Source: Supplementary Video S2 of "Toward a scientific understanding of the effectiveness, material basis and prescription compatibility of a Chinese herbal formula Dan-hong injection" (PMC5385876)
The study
The authors test Dan-hong injection (DHI), a Chinese herbal formula made from Salvia miltiorrhiza and Carthamus tinctorius, in rats and mice with disturbed blood circulation. In the mouse part, a laser is used to injure the wall of a small brain arteriole and induce a thrombus in living, anaesthetised male C57BL/6J mice.

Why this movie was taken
It is the example from the DHI group (Video S1 is the control, given saline). A cerebral arteriole (chosen at 18 ± 3 µm diameter, blood velocity 3 ± 1 µm/ms) is imaged through a thinned-skull cranial window by two-photon microscopy. Green is FITC-dextran injected into the tail vein, which labels the blood plasma; blood cells are not labelled. The vessel wall is irradiated at 800 nm in bleach mode; DHI is given intraperitoneally after the thrombus is induced, and the vessel is observed again 30 min later. The paper does not say which of these stages the movie covers. Single panel; printed clock runs from 0 to about 70 s; scale bar 75 µm.

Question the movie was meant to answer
What do the vessel lumen and the blood flow look like over time in a laser-injured arteriole of a mouse in the DHI group?

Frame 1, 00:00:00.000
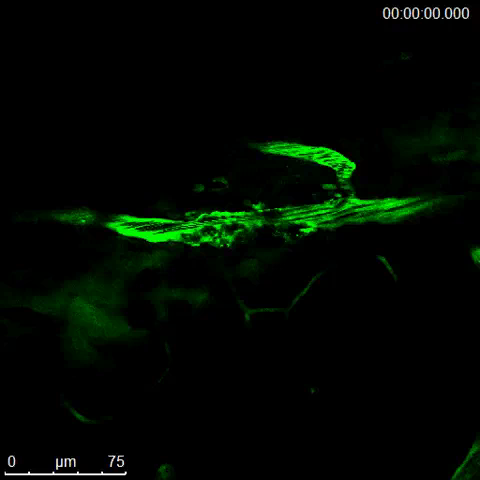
This is a small arteriole on the mouse cortex, with a side branch and, beside it, thin capillaries feeding the tissue. FITC-dextran fills the plasma, so blood cells, mostly red cells, appear as dark gaps; as they move during the scan they smear into dark streaks. Intact endothelium normally keeps platelets quiet and plasma inside the lumen. Laser injury strips that protection: in other work, platelets stick to the exposed matrix and thrombin adds fibrin, building a plug that excludes plasma. The experiment asks how far such a plug obstructs flow in a mouse of the DHI group.

The arteriole already looks injured and partly blocked. Along one side of its middle segment, the smooth plasma column gives way to a mottled mass of dark, unsmeared, cell-sized gaps with bright plasma between them, probably aggregated platelets and trapped blood cells. Toward the branch point the lumen edge is ragged, with a darker patch and a dim band across the lumen. Blood still passes along the opposite wall, and quickly: because the image is scanned line by line, faster cells leave shallower streaks, and those between plug and branch suggest roughly 3 µm/ms if the lines evenly fill each 0.65 s image. Streaks in the branch lean the same way as those in the arteriole. For an arteriole, whose blood divides at a branch, this means blood probably arrives beyond the branch point and part of it goes on past the plug. One frame cannot say whether DHI has been given.

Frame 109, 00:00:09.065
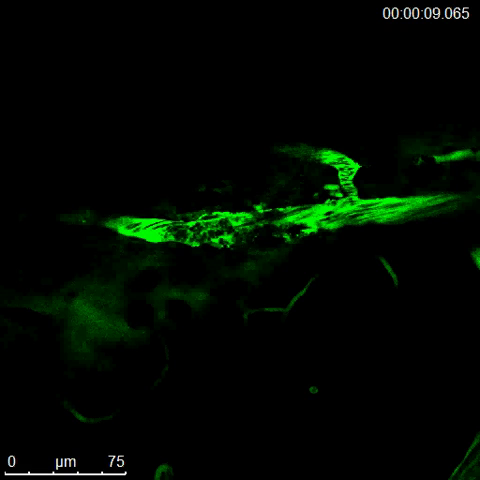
Blood flow past the plug slows as its loose, cell-rich part spreads. For about the first 5 s, shallow red-cell streaks run beside the mass; from about 6 s those between plug and branch become clearly steeper, a fall from roughly 3 to 1.3 µm/ms. Streaks in the branch barely change, so the slowing is local rather than a drop in pressure to the whole area. Meanwhile the mottled mass creeps away from the branch at a few micrometres per second and, by 9 s, fills most of the lumen for some distance, while the dark patch near the branch stays put. Its cells move about a thousand times more slowly than the blood beside them, so they are held, probably by platelets and by one another, and are being pushed downstream.

Part of the widening is a change of optical section: by 9 s the branch's far end fades, its neck fills in and another vessel appears. However, the mottling was already spreading at 6.5 s, when the branch looked much as it had at the start, so real spreading is likely. The dim band between mass and branch was there in the first image and is not new. Streaks persist on both sides of the plug and in the branch: complete occlusion is not shown.

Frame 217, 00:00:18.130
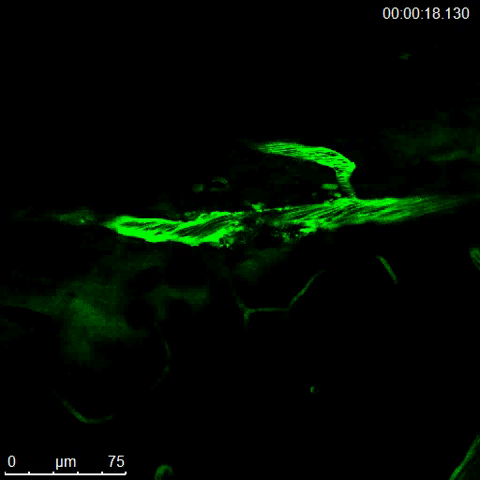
The loose part of the plug breaks away twice, yet flow past the thrombus stays slow. Between 9.7 and 10.4 s, about 30 µm of the mottled mass disappears in a single 0.65 s step and coarse red-cell streaks take its place. A smaller, rounded cluster then builds beside the core and creeps away from the branch at roughly 4 µm/s; between 16.2 and 16.8 s it too is gone. The branch and capillaries change little across these steps, and the section at 10.4 s resembles that at 7.8 s, when the mass filled the lumen, so both losses are probably real. Weakly bound platelets and trapped red cells were probably pushed until they let go. No embolus is seen leaving, but at blood speed one would cross the field between two images.

The vessel has not recovered. Streaks on both sides of the plug remain steep, about 1.2–1.4 µm/ms, less than half the starting speed, while those in the branch do not steepen. The passage beside the core loses about half its plasma signal between 10 and 16 s, so cells probably now choke the throat itself, and clearing the tail behind it does little. The dim band across the lumen nearer the branch persists unchanged. DHI timing remains unknown.

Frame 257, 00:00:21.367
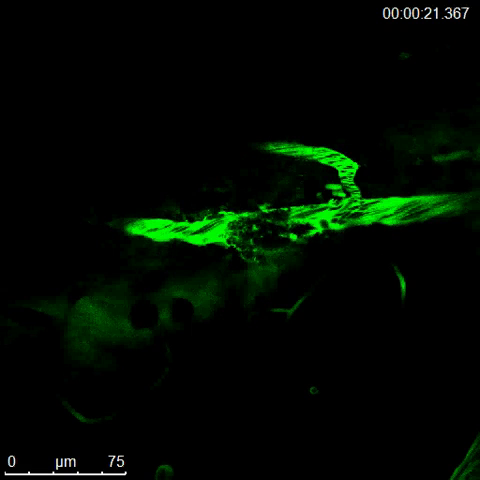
The loose, cell-rich part of the plug stays lodged beside the core, and flow past it remains slow. From 18.8 to 21.4 s its edge on the side away from the branch moves only a few micrometres, while the throat along the branch-side wall stays filled with cell-sized gaps. Coarse, steep streaks on both sides indicate red cells moving at about 1 µm/ms, so the clearing at 16.8 s removed loose material without reopening the narrowest point. Platelets and red cells held against an activated thrombus surface would do this, but the dextran cannot distinguish these cells or show fibrin.

At 21.4 s the mass spans most of the lumen over roughly 35 µm and bulges past the wall opposite the branch, with fine plasma threads between the cells. This could be blood pushing through the injured wall. However, the nearby capillaries have changed too, so a different depth may expose it. Streaks persist on both sides and in the branch: blood still moves, but the bypass is not resolved.

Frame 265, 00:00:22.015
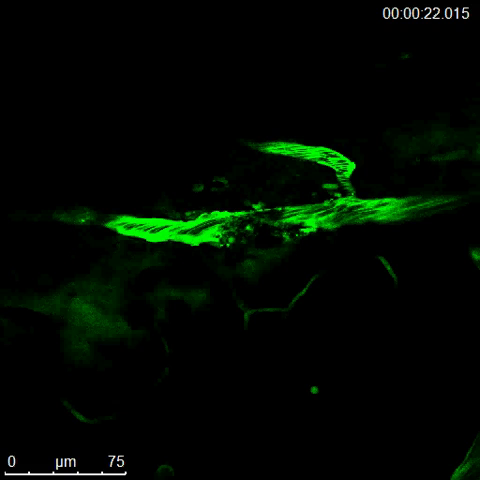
The outward bulge of the plug is probably not blood escaping through the wall. Within 0.65 s its lace of cells and plasma threads is gone from beyond the lumen edge, while the capillary fork beside the arteriole extends and the branch's neck thins. Such broad changes point to a shifted optical section, so the bulge was probably part of the injured wall or thrombus at another depth; the faint haze still outside the wall leaves a small plasma leak possible.

The thrombus itself persists. A dark core roughly 10 µm long excludes plasma in both frames, as expected of tightly packed platelets, with or without fibrin, while looser, cell-sized gaps remain beside it. Plasma now reaches further along the branch-side wall, with streaks angling toward that narrow passage, but the depth shift prevents calling this reopening. Streaks on both sides and in the branch show that red cells are still moving, so the obstruction remains partial as far as this plane shows.

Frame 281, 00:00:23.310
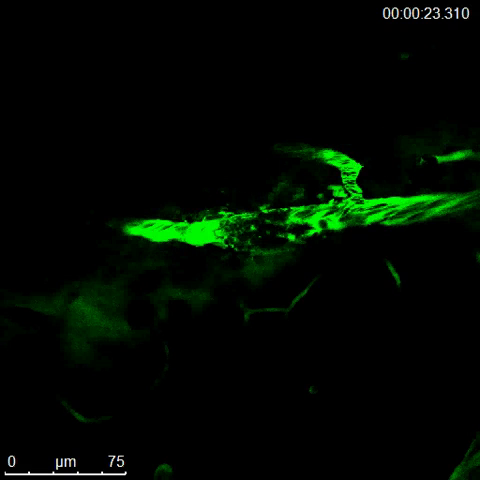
Flow past the plug stays slow and uneven, with plasma and cells reaching its edges in unequal proportions. At 22.7 s a streak-free, plasma-rich pocket replaces red-cell streaks on the plug's branch side, and by 23.3 s cell-sized gaps break it up while a similar pocket borders the other side. With red cells arriving slowly and irregularly at a narrow throat, plasma can fill the spaces between them, either because some red cells are briefly held back or because few arrive.

A rounded gap about 6 µm wide near the branch point is not smeared. A gap of the same size sat in the same place at 11, 19.4 and 21.4 s, each time with this kind of shift in optical section, so it is probably a fixed structure, such as a wall-bound cell or platelet clump, that only this depth reveals.

The plug looks nearly wall to wall at 23.3 s, but the branch's far end fades, its neck fills in and another vessel appears, much as at 9 s. The wide mass is therefore probably another depth of the existing thrombus, and the broadening at 21.4 s should not be taken as growth alone. Streaks in the branch and on both sides still indicate moving blood.

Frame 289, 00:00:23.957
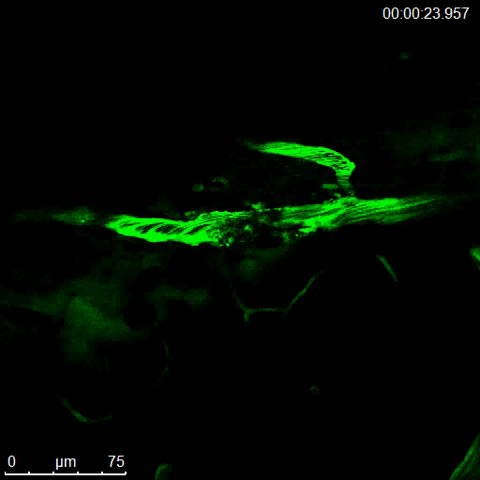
Red cells again reach both edges of the plug, but slowly, so the plasma-rich pocket on the side away from the branch was short-lived without any real recovery of flow. The coarse streaks now filling that segment are steeply slanted, as left by cells moving at only about 1 µm/ms or less. Plasma reaches further along the branch-side wall beside the mottled cells, but the passage is still choked beside the dark core, and the obstruction remains partial.

The plug looks narrower mainly because the optical section has shifted back: the branch's far end returns, its neck thins and the neighbouring vessel fades. This supports reading the nearly wall-to-wall mass at 23.3 s as another depth of the same thrombus, with breathing or other brain movement a likely cause.

Near the branch point the rounded gap is gone with the shift, as expected of a fixed structure that this depth misses rather than a held cell swept on. The finer, shallower streaks there could mean briefly faster red cells, but one image with a depth change cannot show it.

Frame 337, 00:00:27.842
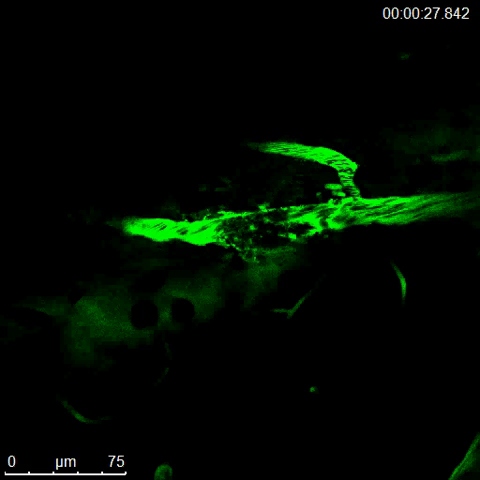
Flow past the thrombus is now at its slowest so far, while the thrombus itself holds its shape. From 24 to 27.8 s the streaks on both sides are coarse and steep, about 0.8–0.9 µm/ms, less than a third of the starting speed; those in the branch are no steeper, so the resistance lies at the plug. Until 27.2 s, with the optical section nearly steady, the dark core and cell-sized gaps barely move, as expected of a wall-anchored aggregate that keeps the throat narrow. Red cells reach its far edge unevenly: at 25.9 s a streak-free plasma pocket sits there, and by 26.5 s streaks have replaced it. At this low speed, a brief gap between arriving red cells could explain it.

At 27.8 s the lacy bulge returns at the wall opposite the branch, but the capillary fork and tissue haze change with it. Its return at another depth supports a lasting part of the injured wall or thrombus, not new growth. Haze now extends from near the bulge around two dark, rounded areas about 15 µm wide, possibly cell bodies excluding leaked dextran. The same haze showed at 21.4 s in a similar shift, which makes earlier plasma leakage more plausible, though out-of-focus signal remains possible.

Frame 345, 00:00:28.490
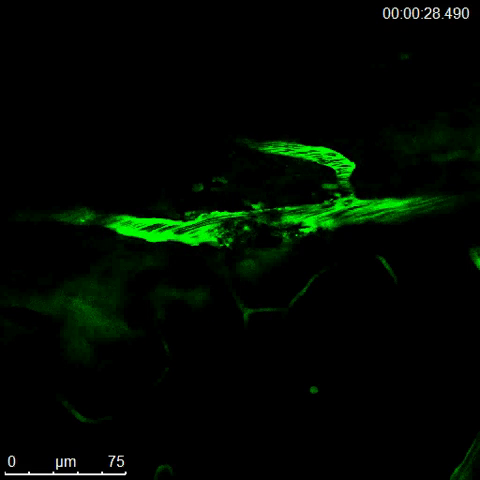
Blood still reaches the plug through a narrow passage along the branch-side wall, where the lumen is least obstructed. On the side away from the branch, red-cell streaks bend into line with that wall and meet a plasma strip only a few micrometres wide. This strip continues thinly past the dark core to the streaked segment near the branch, the clearest view of the bypass since the first seconds. The streaks are still coarse and slanted, so red cells remain slow, and where they fade in the narrowest part plasma may pass more easily than cells.

The passage has probably not just opened: the lacy bulge is gone, the capillary fork extends and the branch's neck dims, so the section has shifted again. The core still excludes plasma on the opposite side, so a firm thrombus persists.

The haze around the two dark, rounded areas largely fades within 0.65 s, too fast for leaked dextran to clear. A pool that has left the plane would look the same, so the fading neither supports nor excludes leakage; a faint patch remains beside the injured wall.

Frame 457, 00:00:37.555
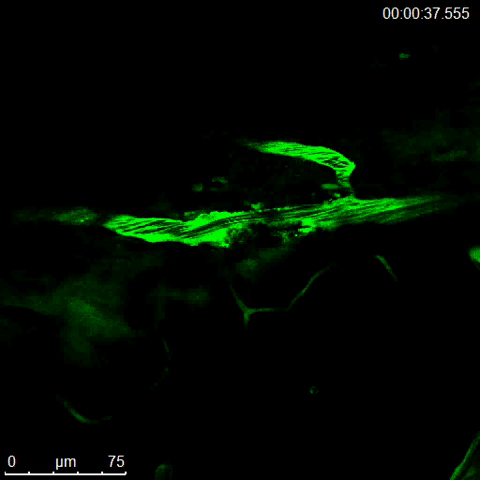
The loose mass gives way and blood speeds up past the thrombus, the largest change so far. Until 35.6 s a mottled cluster fills the throat and streaks on both sides stay steep, about 1.2 µm/ms between plug and branch, although the passage has been brightening slowly since about 30 s. Between 36.3 and 36.9 s roughly 20 µm of that cluster disappears. By 37.6 s long, shallow streaks sweep along the branch-side wall between the branch point and the segment beyond the plug, through a channel roughly 8–10 µm wide, at about 2 µm/ms. The image at 36.3 s is shifted in depth, but those at 35.6 and 37.6 s are closely matched, and the branch's own streaks do not change, so the reopening is probably real and local.

Slow erosion of the throat, then detachment of weakly held platelets and jammed red cells, would explain this, though no embolus is seen. The dark core stays anchored, and the dim band beside it still crosses the channel as it has from the start. This cannot be credited to DHI.

At 29.8 and 31.7 s the haze around the two dark, rounded areas briefly returned with a depth shift, as expected of a standing pool that moves in and out of the plane.

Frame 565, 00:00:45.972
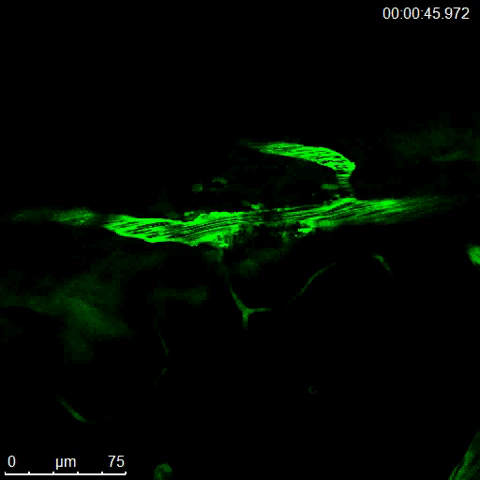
The bypass stays open and fast, so the reopening at 37.6 s is holding for seconds rather than closing again. From 38 to 46 s fine, shallow streaks run through the segment away from the branch and resume between plug and branch, at roughly 2.7 µm/ms, close to the speed of the first seconds. The same red-cell stream must pass between these two segments, because no side branch is visible between them.

The dark gap across the channel beside the core is not a new jam. It has kept the same place since the first image and hardly varies as the flow speeds or slows. The firm thrombus may overlap the lumen there, the channel may dip out of plane, or something above may cast a shadow; this view cannot tell which.

On the side away from the branch, a wedge of bright plasma with few streaks lies against the core and the opposite wall, where the loose mass used to be. If blood runs from the branch toward this segment, the wedge is a sheltered wake that red cells skirt. The tissue haze around the two dark, rounded areas appears only at 41.4 and 43.4 s, in single images with the section shifted, fitting an existing pool at another depth rather than new leakage.

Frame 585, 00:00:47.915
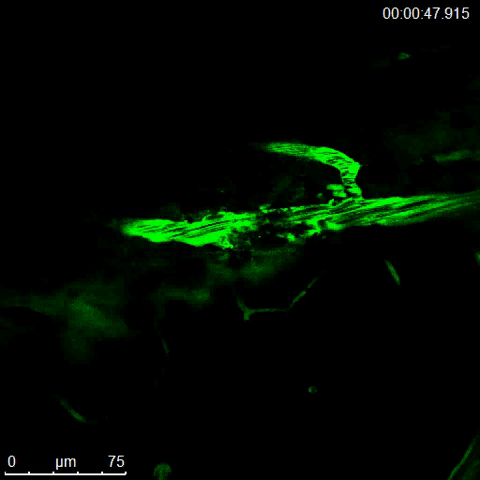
Red cells continue to pass the thrombus through the channel along the branch-side wall. Until 47.3 s, with the optical section nearly steady, the firm core stays in place and fine, shallow streaks run on both sides of the fixed dark band beside it, so flow remains fast. A few cell-sized gaps now cling to the core's edge away from the branch, beside the plasma wedge, perhaps cells beginning to collect in slow flow.

At 47.9 s the mottled mass spans nearly wall to wall over roughly 25 µm, leaving a broken plasma line along the branch-side wall. The branch's neck fills in and its far end fades, as at 23.3 s, so this is probably another depth of the same thrombus, not regrowth within 0.65 s. Its recurrence suggests a plug bulkier at that level. Streaks in the branch and on both sides indicate continuing flow, and a dark break in the plasma of a nearby capillary may be a red cell in single file.

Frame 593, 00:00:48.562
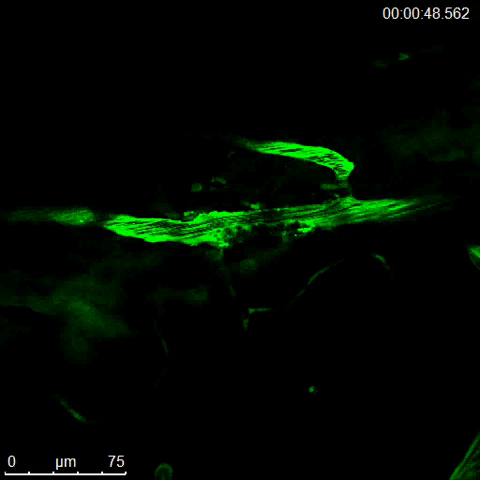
Red cells still pass the thrombus along the branch-side wall, which supports the last note's view that the nearly wall-to-wall mass was another depth of the plug. Within 0.65 s, fine lengthwise streaks again occupy both the segment away from the branch and the strip, roughly 8 µm wide, that leads to the branch point. The branch's far end returns and its neck dims, so the section has shifted and this is not evidence that the passage has just opened.

The strip is dimmest beside the dark core, at the same place as in every earlier image, whether flow was slow or fast. A fixed cause, such as thrombus overlapping the lumen, a dip out of plane or a shadow, is therefore more likely than red cells packing there. The core and its cell-sized gaps stay on the opposite wall, as expected of a firmly anchored thrombus.

Away from the branch, a dark break now separates the arteriole from a fainter stretch in line with it. The vessel probably dips out of plane there, so this is not good evidence of a second blockage.

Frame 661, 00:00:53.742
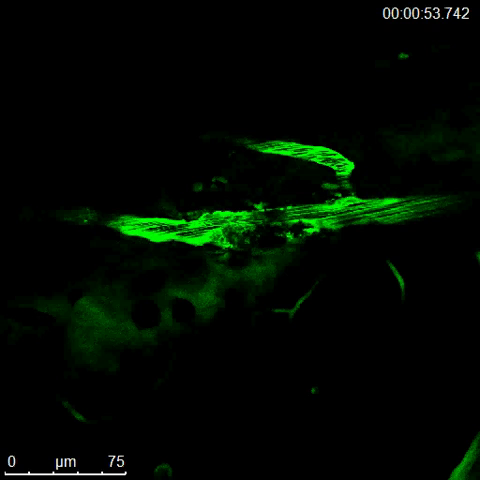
Red cells keep streaming past the thrombus, so the bypass that opened at about 37 s has now lasted some 16 s. Until 53.1 s fine, shallow streaks run on both sides of the firm core at much the same slant, about 2.5–3 µm/ms, while the core stays anchored. The loose, cell-rich part is small but still gaining: its gaps slowly spread into the plasma wedge on the side away from the branch, by only a few micrometres over this interval. Cells are probably collecting in slow flow there without narrowing the stream; this cannot be attributed to DHI.

At 53.7 s the dark band beside the core looks starker, but it lies where it always has. The capillaries and tissue haze change at the same moment, so another depth of the plug explains it better than closure.

The haze at 49.9 and 53.7 s forms a band from beside the injured wall to the two dark, rounded areas, whose edges are sharp. Cell bodies excluding dextran between them would look like this, so plasma leakage through the laser-damaged wall is more likely than out-of-focus signal. The pool shows whenever the section shifts this way, so it was probably already there; its age is unknown.

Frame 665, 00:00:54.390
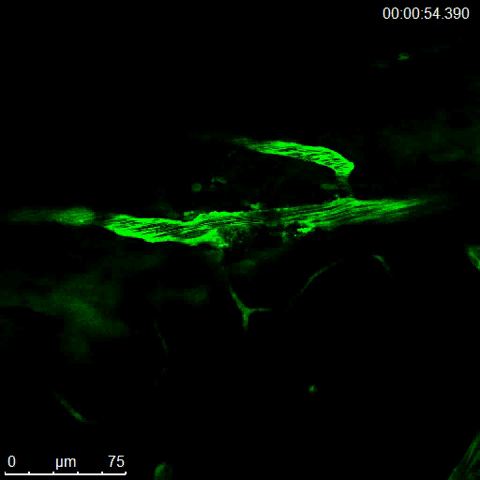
Red cells still pass the thrombus along the branch-side wall, and the return to the usual section shows that nothing closed at 53.7 s. Within 0.65 s, their streaks again bend around the firm core on the side away from the branch and run on between core and branch point, dimming only at the fixed dark band. The capillary fork and the fainter stretch of arteriole reappear as the haze fades, so this is probably a return to another depth, not a passage that has just opened.

Where the core meets the opposite wall, on the side away from the branch, a wedge of plasma with few streaks sits outside the curved path of the red cells, with cell-sized gaps at its inner edge. The shared slant of branch and arteriole streaks puts this side downstream, so the wedge is probably the slow wake behind the core. Plasma stays there while red cells follow the faster stream, although flow inside the wedge is not measured.

The haze no longer outlines the two dark, rounded areas. Leaked dextran could not clear that fast, so the pool has probably left the plane; leakage remains likely but unproven.

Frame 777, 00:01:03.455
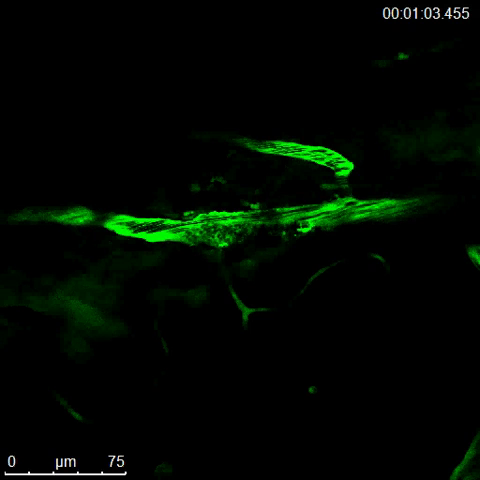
The loose, cell-rich part of the thrombus builds up again over several seconds, filling the sheltered wake on the side away from the branch. The plasma wedge seen there at 54.4 s gives way to cell-sized gaps from about 56 s, and by 63.5 s the mottled mass runs roughly 40 µm along the opposite wall, about twice its earlier length. Its edge advances away from the branch at about 3 µm/s, with a streak-free plasma margin moving ahead of it. The capillary fork and branch look nearly the same at both ends, so this is probably real accumulation. In microchannels, platelets likewise aggregate in the slower flow just downstream of a narrowing (PMC3806794). Slow flow beside an activated surface would let platelets and red cells collect, though dextran cannot tell them apart.

Unlike the spreading before 10 s, this growth does not choke the vessel. The passage beside the core stays bright, and streaks between plug and branch keep nearly the shallow slant they had at 54 s, about 2.5 µm/ms. Position may matter more than length: this mass lies along the opposite wall and leaves the branch-side channel free. The bypass persists, but the thrombus has not stabilised.

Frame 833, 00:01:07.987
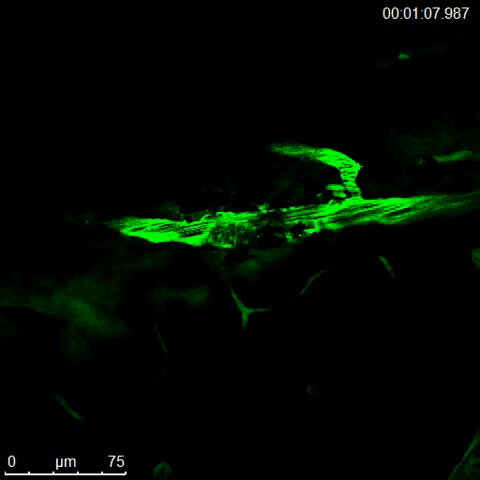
The loose, cell-rich part of the thrombus grows a little further, then gives back some of its length. By 66 s it runs about 45 µm along the opposite wall, while red cells stream past it along the branch-side wall. Between 66.7 and 67.3 s, with the capillary fork and branch almost unchanged, about 10 µm of its edge away from the branch is replaced by plasma and red-cell streaks. A sudden loss after steady growth resembles the earlier clearings, though smaller; flow has probably torn off weakly held cells, although none are seen leaving.

By 68 s a rounded cluster roughly 25 µm long remains, with plasma pooled against it along the opposite wall. The branch's neck fills in and its far end fades, so this shift in optical section makes the full shortening uncertain. The dark band beside the firm core lies in its usual place and does not show closure. Streaks between plug and branch are at most slightly steeper than before, within their scatter, so flow is largely kept up. Short dark bands across the now visible neck suggest red cells still move between arteriole and branch. The haze around the two dark, rounded areas shows only at 66 s, again with a depth shift.

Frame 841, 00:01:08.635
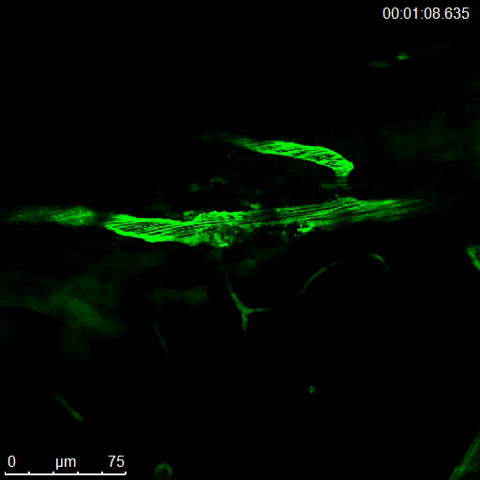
Red cells still pass the thrombus along the branch-side wall, so nothing closed at 68 s. Within 0.65 s, their long, shallow streaks again run from the segment away from the branch, past the firm core, to the branch point, dimming only at the fixed dark band beside the core. The branch's neck fades and its far end returns, as does the fainter stretch of arteriole, so the section has shifted and the channel was probably open all along at this depth.

The loose, cell-rich part still sits on the opposite wall, roughly 30 µm long, shorter than the 45 µm at 66 s. Depth is now close to that before the 68 s shift, which supports some real loss of weakly held cells. Plasma pooled beside the mass at 68 s is now crossed by streaks, leaving a thin plasma rim along that wall. Red cells may have refilled the pocket, or it may lie out of plane. The obstruction remains partial.

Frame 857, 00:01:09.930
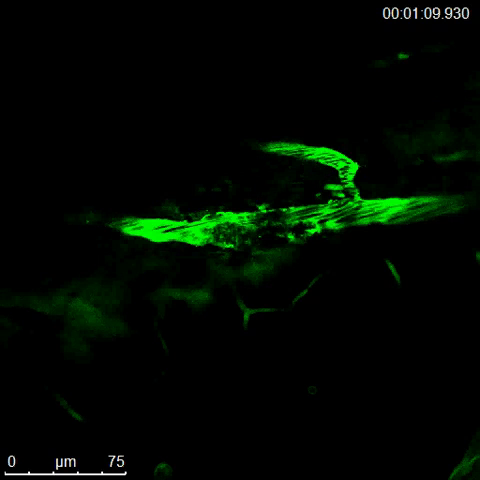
Blood is still passing the thrombus as the recording ends, and no new closure is shown. At 69.3 s, with the branch and capillary fork almost unchanged, streaks run on both sides of the dark band beside the firm core. That band is as dark and lies in the same place as 0.65 s earlier and throughout the recording, so it is a fixed feature rather than newly caught cells. The loose mass has lost a little more of its edge away from the branch, and streaks now cross that space.

At 69.9 s the core and its cell-sized gaps look nearly wall to wall, but the branch's neck fills in and its far end fades, so this is probably the bulkier level of the plug seen before, not growth. The streaks look steeper there, but one image at another depth cannot show slowing. Near the branch point, streaks bend toward the neck, and short dark bands cross it, which supports red cells moving between arteriole and branch. Over 70 s the lumen stays partly blocked by an anchored core, while flow past it falls to about a third, then recovers at about 37 s and is still largely maintained. No effect can be attributed to DHI.

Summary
A laser-injured arteriole carries a wall-anchored thrombus that only partly blocks it, and blood keeps passing along the opposite, branch-side wall. In other work, such thrombi have a dense core of platelets and fibrin and a loosely packed, fibrin-free shell (PMC8745592). This movie fits that picture, although dextran shows only where plasma is excluded. The dark core stays in place throughout. The loose, cell-rich part creeps away from the branch at a few micrometres per second, then loses 10–30 µm in a single 0.65 s step at about 10, 16.5, 36.6 and 67 s. Red-cell streaks report flow: roughly 3 µm/ms at first, 1.2–1.4 from about 6 s, 0.8–0.9 at 24–29 s, then 2–3 from about 37 s onward, when the cluster choking the throat gives way. A second build-up, to about 45 µm by 66 s, lies along the opposite wall and leaves the channel open. Streaks in the branch change little, so the slowing is local. The dark band across the channel is fixed from 0 s, and the nearly wall-to-wall views at 23.3, 47.9 and 69.9 s are probably another depth of the plug; at 9 s depth adds to real spreading.

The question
The movie answers much of it. The lumen stays partly blocked for 70 s and is never shown closed. Flow past the plug falls to about a third and then recovers for at least 30 s, but the core remains, so the vessel is not fully recanalised. Speeds assume that scan lines evenly fill each image; the relative changes do not depend on this. Blood probably arrives beyond the branch point and divides there, with the plug downstream: branch and arteriole streaks slant alike, and the loose mass creeps the same way. In the control example (Video S1), the mottled contents of the injured vessel stand still for 20 s and cells in its adjoining plasma creep at about 1 µm/s, while a neighbouring vessel streams. With one animal each, no pre-injury view and unknown stages, that contrast cannot be credited to DHI.

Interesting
First, the loose part grows slowly and fails suddenly while the core holds. This could mean weakly bound platelets giving way under rising load, or a jam of red cells breaking up. I am fairly sure of the cycle, unsure of the cells. Labelling platelets (anti-GPIb) and fibrin, with fast volume imaging, would separate these.

Second, where cells collect seems to matter more than how many. Filling of the throat beside the core goes with slow flow, whereas a longer mass in the probable wake behind it does not. Confidence is moderate, because this is one vessel and the section drifts slowly. Line scans on both sides of the plug, with tracer beads in the wake, would test it.

Third, haze beside the injured wall outlines dark, rounded areas in single, depth-shifted images from 14.9 to 66 s, at broadly similar strength. This suggests a standing pool of leaked plasma around cell bodies. Confidence is moderate; depth stacks before and after injury, with differently sized dextrans and a cell label, would test it.

